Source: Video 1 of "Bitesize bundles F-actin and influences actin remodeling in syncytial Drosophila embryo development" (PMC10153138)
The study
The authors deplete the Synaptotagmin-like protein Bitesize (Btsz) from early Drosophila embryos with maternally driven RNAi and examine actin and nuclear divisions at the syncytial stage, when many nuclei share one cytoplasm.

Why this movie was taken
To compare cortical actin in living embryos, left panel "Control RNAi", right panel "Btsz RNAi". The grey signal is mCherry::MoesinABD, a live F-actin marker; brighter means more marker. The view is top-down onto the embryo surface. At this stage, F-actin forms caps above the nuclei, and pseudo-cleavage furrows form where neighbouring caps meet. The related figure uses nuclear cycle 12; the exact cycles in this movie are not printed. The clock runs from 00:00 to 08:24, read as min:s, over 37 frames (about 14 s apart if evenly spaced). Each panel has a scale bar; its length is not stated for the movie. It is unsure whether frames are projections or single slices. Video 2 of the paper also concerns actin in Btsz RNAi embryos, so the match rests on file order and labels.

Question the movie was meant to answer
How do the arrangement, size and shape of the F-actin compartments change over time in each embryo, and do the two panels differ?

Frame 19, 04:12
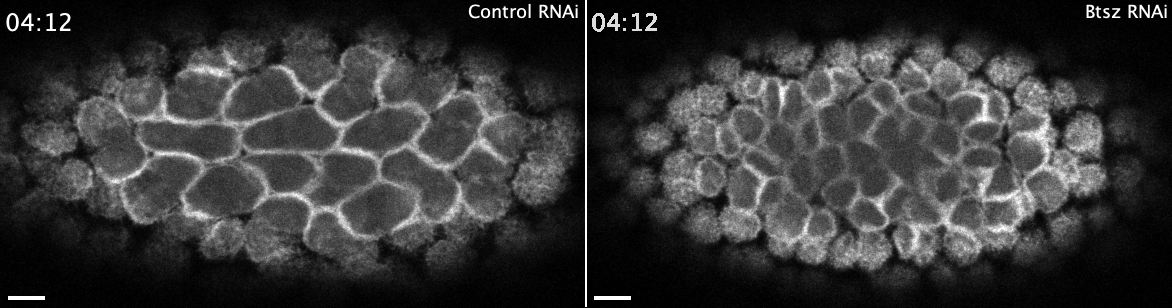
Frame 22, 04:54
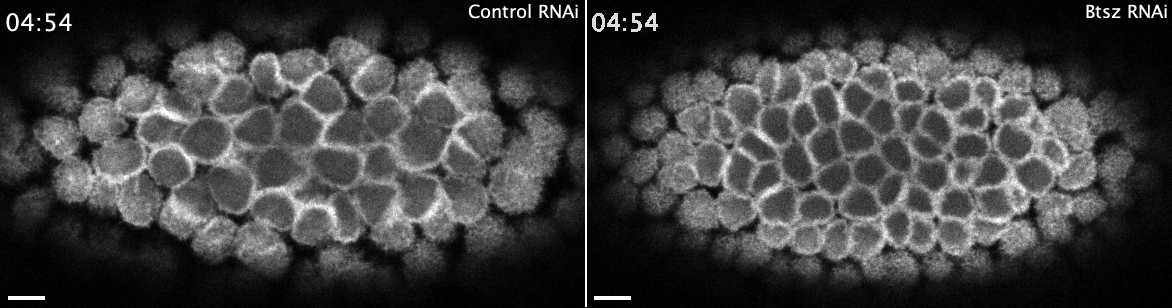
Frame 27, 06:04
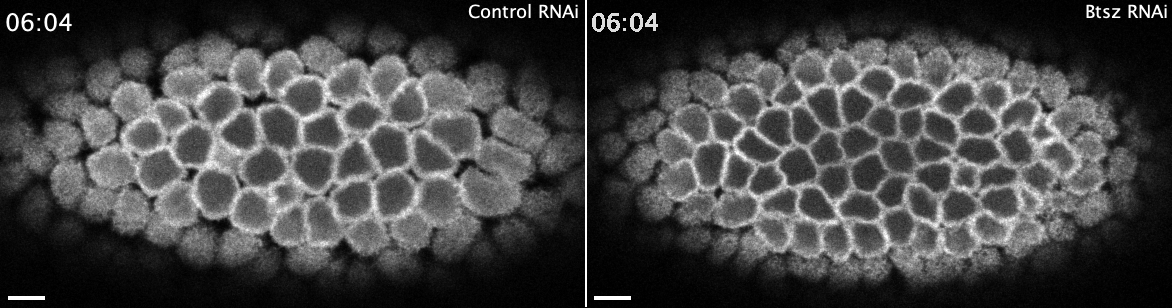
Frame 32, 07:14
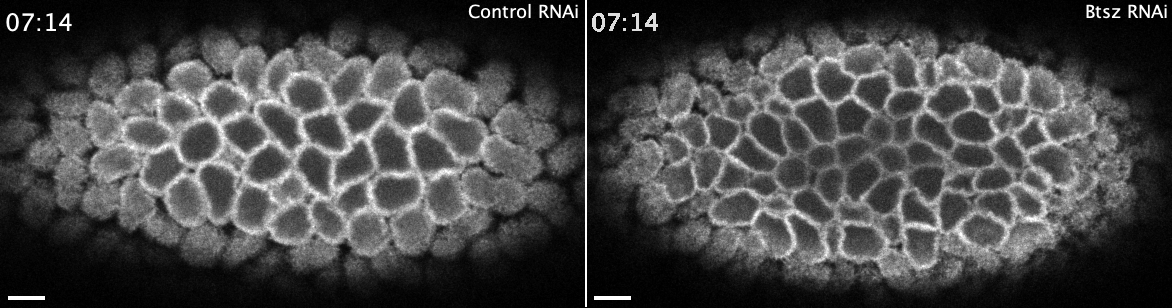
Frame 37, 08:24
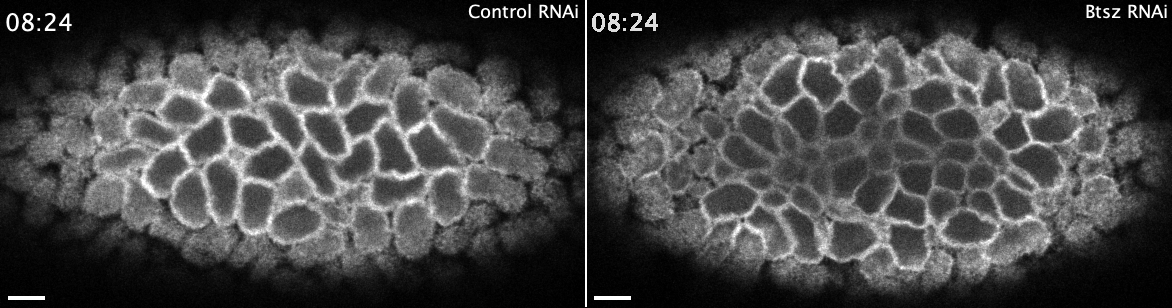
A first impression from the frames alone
Flank caps of the Btsz RNAi embryo roughen earlier than the known phase lead predicts. Seen: around division the control resembles the Btsz RNAi embryo about 40-55 s late. The Btsz flank caps are clearly ragged by 07:14, so a constant lead predicts ragged control caps by about 07:54-08:09. At 08:24 they are still mostly smooth. The two Btsz roughenings (about 01:10 and about 07:14) are also only some 6 min apart, while syncytial cycles 10-13 are usually reported as about 9 min or longer at 25 C. Inference: either the Btsz embryo is cycling faster and gaining on the control, or its caps lose order in interphase or prophase, uncoupled from mitosis. The second would be a cap-stability defect that the phase-lead account hides.

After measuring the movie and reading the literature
Even actin caps become unequal after a division
In one fly embryo depleted of Bitesize, 24 of 45 tracked actin caps shrank and 15 of 45 grew within about three minutes of starting nearly equal, against 1 and 14 of 26 in one control, but the timing does not show faster cycling and the cause was not tested.

Three needed tests could not be run: there is no nuclear marker, no z-stack and only one embryo per genotype. Cause is therefore inferred throughout.

Each nucleus of the syncytial embryo sits under an actin cap rebuilt every cycle. The first reader saw Btsz RNAi flank caps ragged by 07:14 while control stayed mostly smooth to 08:24, and proposed faster cycling or cap failure outside mitosis. The appearance is real: right-end Btsz caps are broken-edged by frames 25-27, control ones only at 36-37, and a texture score agrees.

The predicted timing does not hold. The lead is 2-4 frames near the texture peak and cap recovery, but 4.4-7 frames (61-98 s) when caps first roughen. Compared roughening with roughening, control is due at about 08:15-08:52, at or past the end. Control also repeats the same score after about 6.3 min, and neither embryo reaches a second mitosis, so faster cycling is unsupported. Against my reading, the second lead is still larger than the first (8-13 versus 5-7 frames, three of three rings).

The clearer change is in cap size. From frame 25 to 37, 24 of 45 tracked Btsz caps shrink below 0.7x and 15 of 45 grow above 1.2x, with area CV rising from 0.16 to 0.59. In control 1 of 26 shrinks and 14 of 26 grow, with CV 0.25 to 0.22. Before the division the Btsz embryo shows no such split: 0 of 12 shrink. Some outer Btsz shrinkers are probably tracking losses; the inner zone gives 11 of 21 versus 1 of 12.

Two results limit this. If control is shifted by the full 7-frame lead, Btsz at frame 30 has the same CV as control at frame 37 (0.22), so a difference at matched phase is not shown. And the Btsz footprint grows 72%, so slice depth may change. The depth test that could be run came out against a simple depth effect: size change does not follow distance from the centre (rho -0.02, p=0.88) and all radial zones diverge. Tilted furrows remain possible. Shrinking and growing neighbours do not alternate significantly (p=0.054).

I infer aftermath of a faulty mitosis: furrows are missing in Btsz frames 9-14, and the paper reports furrow loss, spindle collision and nuclear fallout (also 39, 40). Shrinking caps were not traced to missing furrows. The paper already plots the unequal end state (Fig 2B''); what I did not find there is its time course, seen here in one embryo.

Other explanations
A. Optical depth/flattening as main cause (about 15%): for, footprint +72%, central rims dim 146 to 105, shrinkers and growers dim alike (138 to 117, 146 to 127), paper's Btsz furrows are tilted and wavy. Against, test run: size change does not follow distance from centre in Btsz (Spearman -0.02, p=0.88; from frame 28 -0.10, p=0.48), and CV rises in all three radial zones. This does not exclude tilted furrows cut deeper.
B. Faster cycling (about 8%): for, equal-score lead grows from about 6 to 12 frames. Against, no second mitotic fall by frame 37, 6.1 min after the first peak; control has the same interval.
C. Primary interphase cap defect, independent of mitosis (about 17%): for, caps start near-equal (CV 0.16) and then diverge; against, the preceding mitosis had missing furrows and Btsz did not diverge before it (0 of 12). Cannot be separated here.
D. Phase offset alone explains the size divergence (part of the main account): at a 7-frame offset CVs match (0.22); against, no comparable divergence in either embryo in frames 3-9.

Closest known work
Nearest: PMC10153138 (source, opened): same unequal compartments and nuclear fallout, shown as end state. Left as new: only that in 1 Btsz embryo near-equal caps diverge over about 3 min after division. Others opened: PMC8410080 (smooth cap borders need Arp2/3, with myosin tension; weakened networks give rough or irregular caps; different gene); PMC12839969 (cap-edge protrusions change from interphase to metaphase and increase on MIM loss; different gene, no flank timing); PMC13197460 (mitotic failure then loss of cortical nuclei at 29 C; different cause); PMC10898259 (S-phase lengthens over cycles 11-13). PMC13249413, the journal version, was unavailable.

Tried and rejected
Masked autocorrelation of the flank: no usable second peak. First watershed oversegmented control and pre-mitotic Btsz; replaced. Unfiltered tracking included gaps; replaced by filtered tracking. Rim dimming as a predictor of shrinkage: weak (-0.24 and -0.02). Initial area or rim as predictor of fate in Btsz: weak (-0.21 and 0.25). Neighbour alternation: not significant (p 0.054 and 0.093). Cycle length: no second mitosis in either panel.

